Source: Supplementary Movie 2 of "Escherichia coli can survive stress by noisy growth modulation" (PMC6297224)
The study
The authors use single-cell time-lapse microscopy, microfluidics and a stochastic model to study the expression of RpoS, an alternative sigma factor that switches on stress-response genes, and the growth of individual E. coli cells not exposed to a deliberate stress.

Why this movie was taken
Most of the time-lapse data come from a microfluidic device (the Mother Machine). This movie films cells in a different setting, to check whether what was seen there depends on the device. Wild-type cells carry a plasmid with GFP under the RpoS-responsive bolA promoter (PbolA-GFP), a proxy for RpoS. A single cell taken from exponential growth grows on a 1.5% agarose pad containing M9 medium (glucose and Casamino acids) at 37 °C. One panel: phase contrast in grey, GFP in green, display ranges chosen by the authors. 100x objective; 10 min between frames; the printed clock runs from 0.0 to 5.7 h. No scale bar.

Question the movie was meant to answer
As one cell grows into a microcolony on agarose, how does the reporter signal behave over time and across its descendants, and how does it relate to their growth?

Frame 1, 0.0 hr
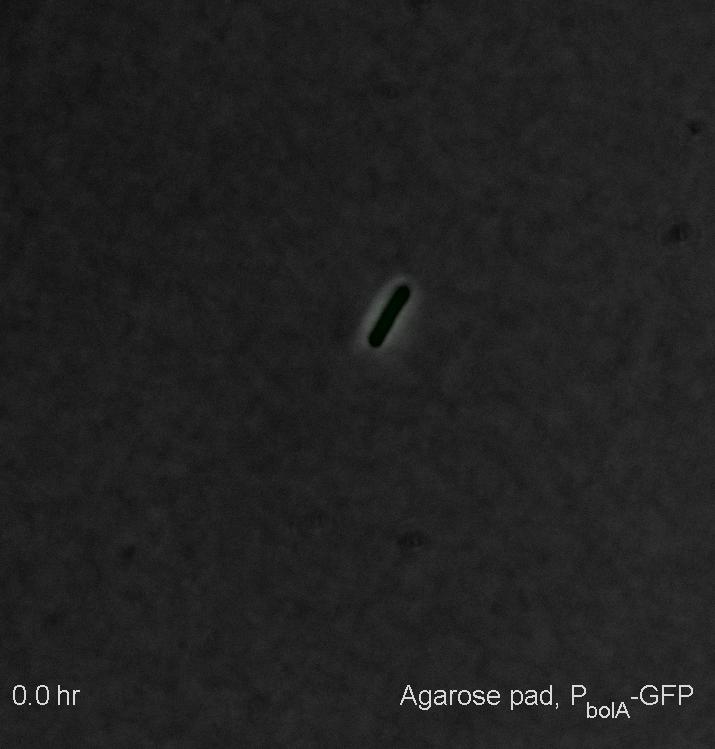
A single E. coli founder cell sits on nutrient agarose, taken from exponential growth and supplied with glucose and amino acids at 37 °C. In such medium the housekeeping sigma factor σ70 directs most transcription, driving ribosome and biomass production. RpoS competes with it for core RNA polymerase and redirects some polymerase to stress-response genes such as bolA. In other work, RpoS in fast-growing cells is kept scarce by weak translation and by RssB-guided ClpXP degradation. The PbolA-GFP reporter reads out RpoS activity with a lag: GFP must mature and, if stable, is lost mainly by dilution as the cell grows. A bright cell may therefore be making more GFP, diluting it more slowly, or carrying more plasmid copies. The experiment asks whether genetically identical descendants diverge in RpoS activity, and whether that tracks their growth, outside the Mother Machine.

The founder is now an intact, smooth rod with no clear septal constriction, so it is probably between divisions. Its reporter signal is barely above background, consistent with low RpoS activity in a fast-growing cell, though the fixed display range could hide a modest level. One frame cannot show its growth rate.

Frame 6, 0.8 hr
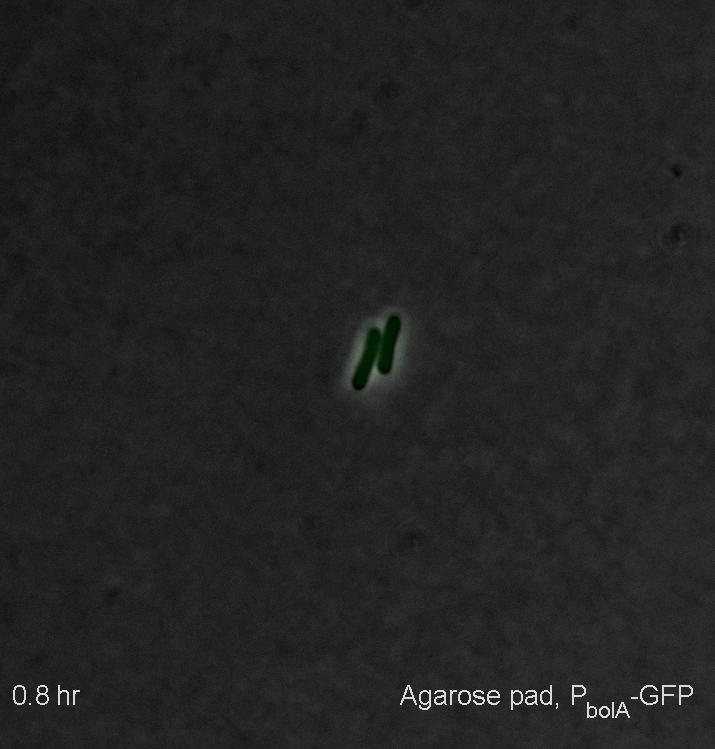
The founder completes a division and both daughters keep elongating. It lengthened for about 20 min, then pinched at mid-cell, where the FtsZ-directed machinery builds the septum, and by 0.5 h it had split into two sisters of nearly equal length. Their new poles then slid past each other, so the sisters lie partly side by side, probably because growth pushes them together under the pad. Total cell length has grown somewhat less than twofold in 50 min. That suggests a doubling time near an hour, slow for this rich medium at 37 °C, perhaps because the cell is adjusting to the pad.

The PbolA-GFP signal rises modestly in both sisters, most clearly after division. Because growth dilutes GFP, a rising concentration means that mature GFP is accumulating faster than dilution removes it. RpoS activity may have risen, possibly as growth slowed, but delayed maturation of GFP made earlier would also fit. The sisters look similar, so there is no clear divergence yet.

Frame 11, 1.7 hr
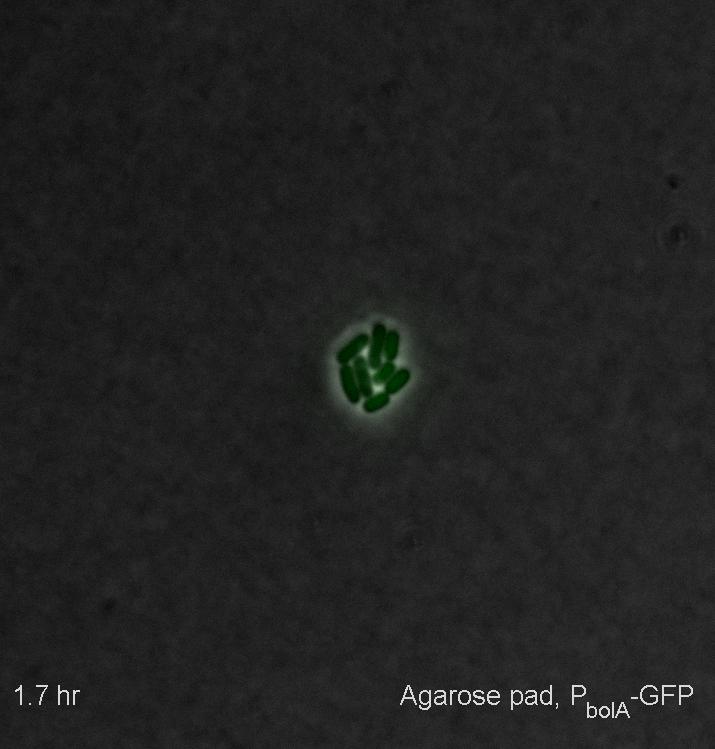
The lineage divides in near synchrony, going from two cells to eight, but the founder's two daughters now begin to found unequal families. Both septate at about 1.0 h and their four daughters follow at about 1.5 h, so divisions come roughly 30 min apart. Total cell length slightly more than doubles in 50 min, so the earlier hour-long estimate probably reflected a brief adjustment. This growth is shared unevenly: one sister's family lengthens about 2.5-fold, the other's somewhat less than twofold. Because both divide on the same schedule, the slower family's newborns are distinctly shorter. Elongating daughters push and slide past one another, folding the end-to-end pairs into a compact single layer.

PbolA-GFP rises in every cell until about 1.3 h, with no difference between the families. Then it levels off and slips slightly in the faster family, while the slower, shorter cells become about a quarter brighter on average. Faster dilution could account for the levelling. GFP's lag means that RpoS activity may have diverged before the signal did, so it is unclear whether growth or RpoS changed first. Unequal plasmid inheritance at the founder's division could also make whole families differ. The gap is small and a few cells still overlap.

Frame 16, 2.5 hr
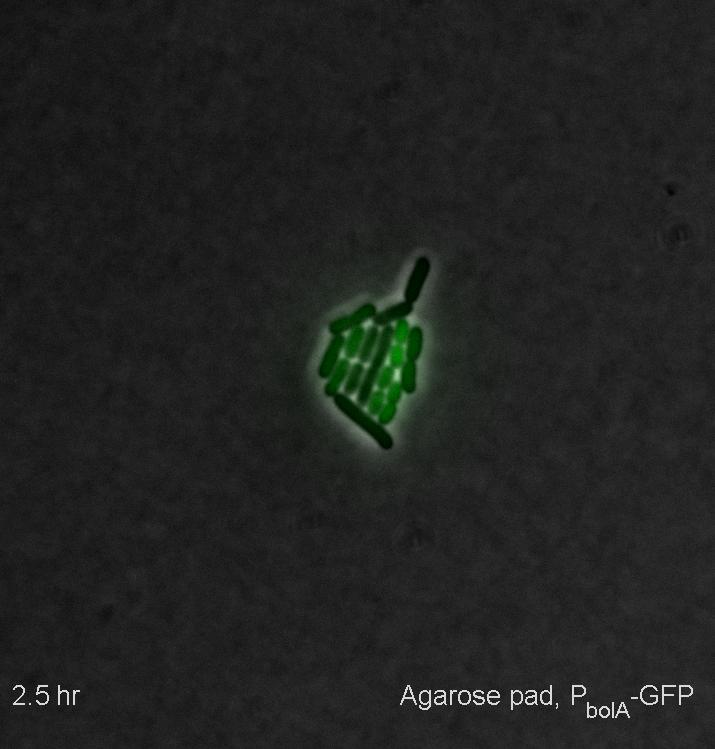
The split between the two sister families widens into strong differences in reporter level and growth. The cluster goes from eight cells to roughly twenty, but unevenly. One dim cell of the faster family divides by 2.0 h, and its outer daughter elongates fast, pushes out of the cluster and divides again by 2.5 h. Another dim rod of that family becomes the longest cell, along the opposite edge. In the slower family, a bright cell elongates little and divides only once, into short daughters.

PbolA-GFP in that cell more than doubles, while it falls to less than half in the outgrowing rod. Other members of the faster family brighten moderately, so family origin does not fix the level. Edge and interior cells have nearly the same typical signal, and bright and dim cells occur in both places, so crowding alone cannot explain the split.

Faster dilution would dim the fast growers, while brightening needs synthesis or maturation to outpace dilution. RpoS may slow growth by competing with σ70, or slow growth may let RpoS and GFP accumulate. Unequal plasmid copy number could also contribute; this interval cannot establish which comes first.

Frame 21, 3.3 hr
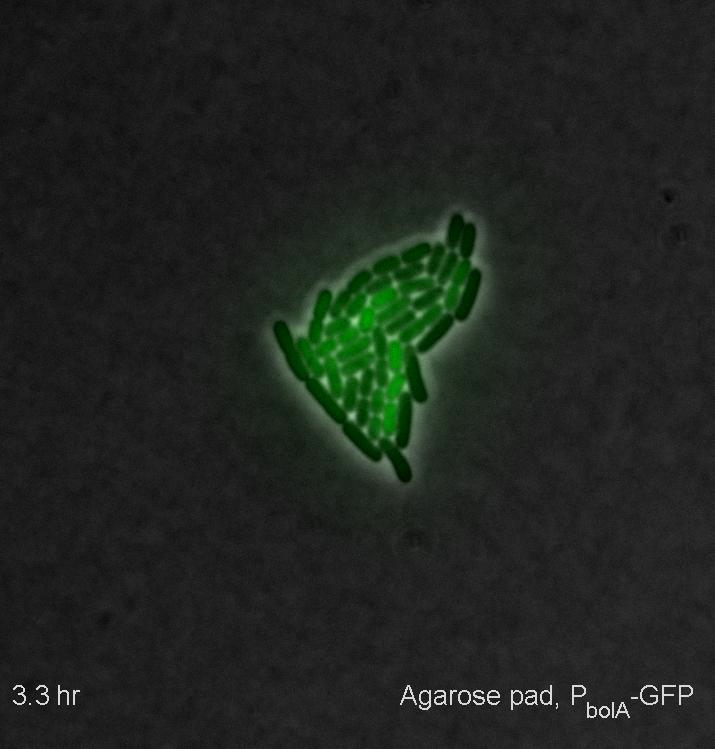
High reporter proves reversible: the two brightest sisters of 2.5 h both elongate and lose roughly a third of their PbolA-GFP signal by 3.3 h, one having divided again. Moderate neighbours on the same edge do likewise. High RpoS activity was thus probably transient in these cells: once synthesis falls or growth resumes, dilution carries stable GFP down. Which changes first remains unresolved.

Meanwhile the colony more than doubles, from about twenty cells to roughly fifty, and its typical reporter level rises by about a third. The dim, long edge rod keeps elongating, splits by 3.0 h and yields four dim cells by 3.2 h. In the lower bright file, several cells stay short and enlarge little while PbolA-GFP stays high or climbs, and a second bright patch emerges in a formerly moderate branch. Bright cells therefore arise anew while others fade.

Bright cells are now mostly interior and the dimmest at the edge. Light spreading from neighbours reaches well past the colony border and must inflate interior readings, though local conditions may contribute as well. Uneven growth bends the files apart, opening a notch.

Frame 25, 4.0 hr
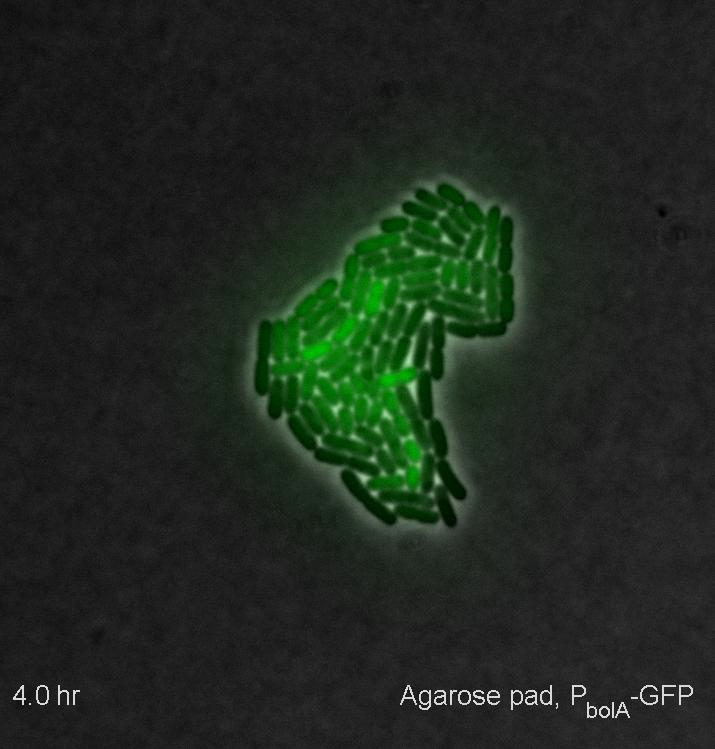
The colony keeps growing quickly even though a few members hold high reporter levels. Cell number and area roughly double in 40 min, to somewhat over a hundred cells, while the bright cell beside the notch lengthens by only about a third and develops a waist. Its PbolA-GFP rises by roughly a sixth despite that growth, so mature GFP is still being added faster than it is diluted; slow dilution alone cannot explain it. Faster-growing neighbours swing the cell nearly crosswise.

At the far end of the lower bright file, a short bright cell divides by 3.8 h into two even shorter sisters that stay bright. The cell in the middle of that file holds its signal until about 3.7 h, then begins to dim as it divides, while the second interior patch brightens into a diagonal row whose cells still elongate. High reporter therefore does not mean arrest, and GFP's lag may blur its relation to growth.

Dim edge rods mostly yield dim descendants, suggesting that low expression persists for a generation or more. Yet the bright notch cell lies close to very dim rods, and several upper-edge cells brighten clearly. Position alone therefore explains the pattern poorly, although interior light overlap still exaggerates contrast.

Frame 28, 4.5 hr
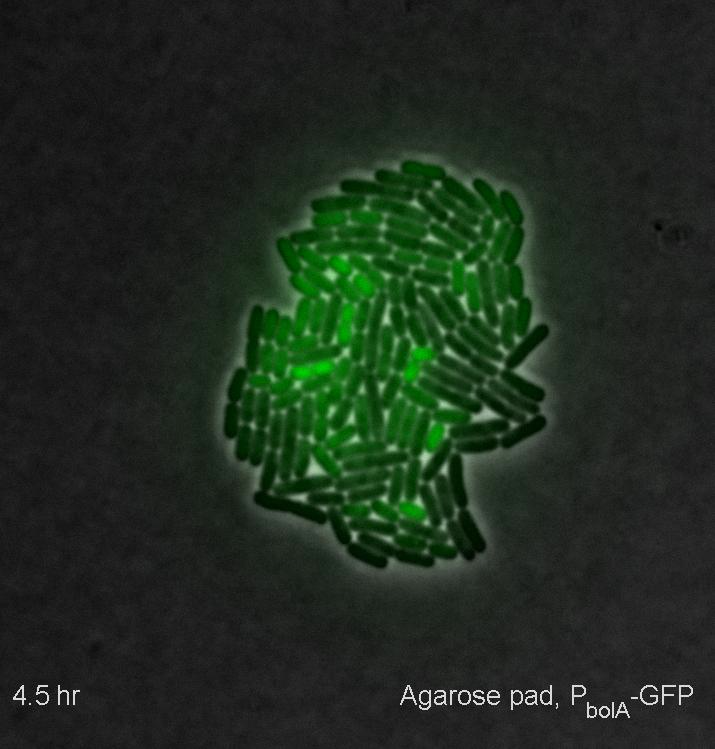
The dim cells now account for most of the colony's expansion, while a few bright cells lag. The bright notch cell was not arrested: its waist completes septation by 4.2 h, but its two daughters stay short and barely elongate through 4.5 h. Both keep high PbolA-GFP, as expected when sisters share a mother's cytoplasm and dilute it slowly. Beside them, dim rods lengthen, divide and fan outward, largely filling the notch. Two bright cells in the lower file also stay short and undivided, although bright cells in the diagonal row do divide.

Much of the previously moderate interior dims as its cells elongate, which fits dilution outpacing GFP accumulation. Photobleaching alone would probably not spare the bright cells. Dim rods now lie deep inside the colony, directly against bright ones, further weakening crowding or light overlap as the main cause. High reporter thus persists through division mainly where growth is slow, but whether RpoS slows growth or slow growth preserves GFP remains open.

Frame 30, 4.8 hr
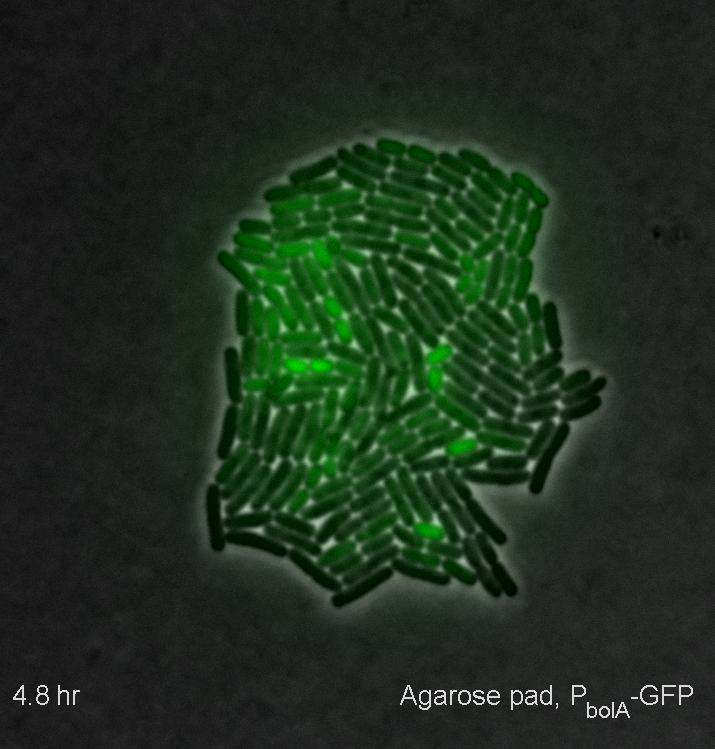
The bright lineages are being outgrown and physically surrounded rather than stopping altogether. The colony spreads by roughly two-fifths in about 20 min, mostly because dim and moderate rods elongate and divide, with dim rods pushing out beyond the edge. The two bright sisters by the former notch change little and neither divides again; the two bright sisters in the lower file likewise lengthen only slightly and stay undivided. Farther inside, a bright end-to-end pair finishes separating, yet its daughters barely elongate and keep high PbolA-GFP.

Division and dilution are thus separate: septation shares GFP between daughters without lowering its concentration, whereas volume growth lowers it. Accordingly, a moderately bright pair near the upper flank splits into four short cells about as bright as their mothers, and another bright cell in the diagonal row divides into two that remain fairly bright.

The brightest cells' near-constant signal despite slight growth probably needs some continued synthesis or maturation, but it does not show whether RpoS causes their slow growth. At the centre, a small dark, rounded profile among the rods at 4.7 h may be the first cell end tipping out of the layer.

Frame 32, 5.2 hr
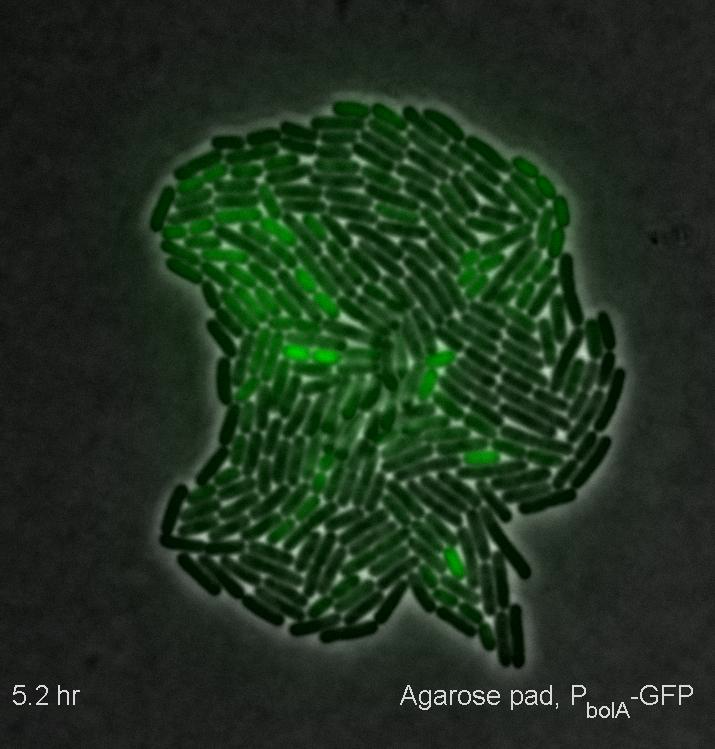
The colony is leaving its single layer as growth in the crowded middle generates pressure. A dark, rounded profile, probably a cell standing on end, is unmistakable there at 5.0 h, and by 5.2 h several tilted or overlapping cells surround it. In other E. coli colonies growing under agarose, compression tips cells into the gel, always near the centre, once in-plane forces exceed the gel's vertical resistance [PMC4208374]; that is probably happening here. Reporter levels in this central patch are now less reliable, because overlap and defocus mix cells' light.

Away from it, dim and moderate rods still drive expansion, while the brightest end-to-end pair stays short, undivided and high in PbolA-GFP. The two sisters at the former notch lengthen by roughly a quarter and dim together by about a fifth, though they lie close to the disturbed patch. The lower-file sisters begin to part ways: one grows by about an eighth and dims by about a seventh, while the other barely grows and keeps its signal. Signal is thus lost where growth resumes, in about the proportion dilution predicts, without any division. Net GFP production has probably become small in the fading cells, but promoter shutdown itself remains unseen.

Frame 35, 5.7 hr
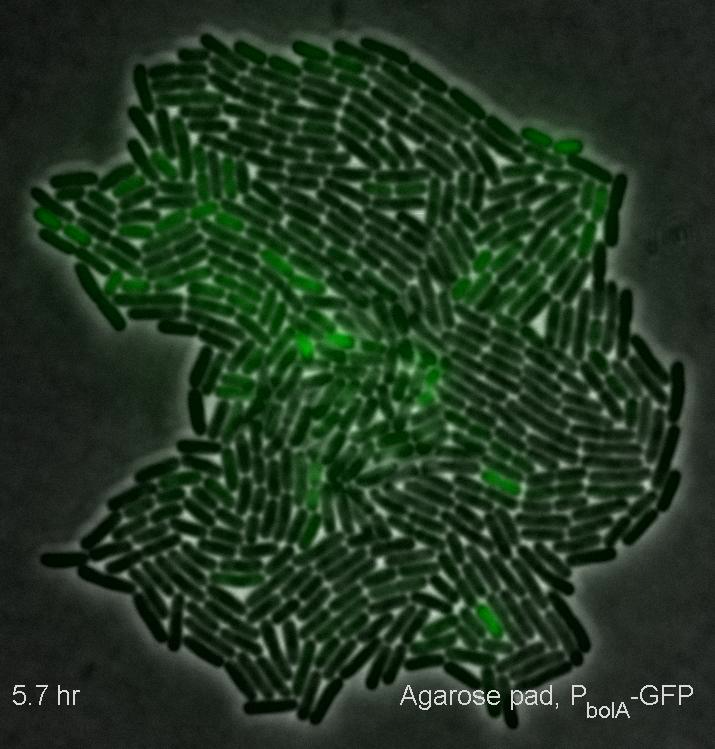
The high-reporter state is now fading across the colony, including in cells that have not divided. The colony's area expands by well over half in about 30 min, mostly as dim rods elongate and divide into outward-bulging lobes. The two isolated bright sisters on the lower flank show how the state ends: the one that lengthens by about a third loses nearly a third of its signal, while the one that lengthens by about a seventh loses about a sixth. Each cell's total GFP therefore stays roughly constant, as expected if little new GFP is made and growth dilutes the old. Bleaching or focus need not be the main cause there. The formerly bright upper-flank patch fades more as its cells grow and fan apart.

The brightest end-to-end pair, steady until now, weakens by about a quarter without clear elongation. Central buckling has reached it, and one of its cells looks foreshortened, probably tipped upward, so length and signal are unreliable there and beside the former notch.

High PbolA-GFP thus marks slow-growing cells for a time, then declines as they grow. Such differences and pulses arise on agarose, so they do not require the Mother Machine; whether RpoS or growth changes first remains unresolved.

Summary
In *E. coli*, RpoS competes with the growth-supporting σ70 for RNA polymerase. PbolA-GFP reports RpoS activity with a lag, since GFP must mature and growth dilutes it. The founder starts almost dark (0.0 h), divides by 0.5 h, and yields eight cells by 1.7 h. The reporter rises about threefold in every cell until about 1.3 h. Then the founder's two daughters found unequal families: one grows faster and its signal levels off, while the other makes shorter cells that keep brightening (1.5–1.8 h). Differences widen by 2.5 h, but the two brightest sisters of that time have regrown and dimmed by 3.3 h as new bright cells appear elsewhere. The colony's typical signal peaks near 3.5–4.0 h, when it reaches about one hundred cells, then falls to less than half by 5.7 h. Bright cells still grow and sometimes divide, but dim neighbours outgrow and surround them by 4.8 h. Daughters of a bright division stay bright at first, because septation shares GFP without diluting it. The crowded centre begins to buckle at about 4.7–5.0 h. By 5.7 h even the undivided bright cells have faded; in the two clearest, signal falls about as much as the cells lengthen, as dilution with little new GFP predicts.

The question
The movie answers this partly. The signal is heterogeneous and changes over time: it rises in all cells (0.0–1.3 h), diverges between two sister families (1.5–2.5 h), is lost by some bright cells and gained by others (2.5–4.0 h), stays high in a few (4.0–4.8 h), then fades (5.0–5.7 h). Relatives often resemble each other for a generation or more, but no branch is permanently bright or dim. High reporter generally accompanies slow growth, most clearly in the two lower-file sisters, which are born by 3.8 h and remain undivided to 5.7 h while the colony's area doubles about every 40 min; some other bright cells elongate and divide. Strong differences therefore do not need the Mother Machine. One colony with a plasmid reporter cannot show whether RpoS slows growth, slow growth raises RpoS or merely preserves GFP, or both.

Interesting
First, the whole family brightens before two sister families part ways (0.0–1.8 h). Moving to the pad, or imaging light, may briefly raise RpoS activity; GFP maturation could also contribute, and unequal plasmid inheritance could explain the split. The pattern is clear, its cause uncertain. Pre-adapted founders, varied light doses and a constitutive control reporter would help.

Second, the brightest cells are often short as well as slow, and two go nearly two hours without dividing (3.8–5.7 h). They hold their signal while lengthening slightly, then lose it as growth quickens from about 5.0 h. RpoS may affect size control, or slow-growing cells may simply be smaller. I am fairly confident of the pattern, not of the cause. Tracking added length per division in wild-type and *rpoS*-deletion cells, with a reporter independent of RpoS, would test this.

Third, the centre buckles from about 4.7–5.0 h, close to persistent bright cells. Crowding is the likely cause, since other *E. coli* colonies under agarose also first leave the plane near their centre [PMC4208374]; whether slow cells act as obstacles that concentrate stress is a guess. Three-dimensional imaging across pad stiffnesses, with colonies lacking *rpoS*, would test it.

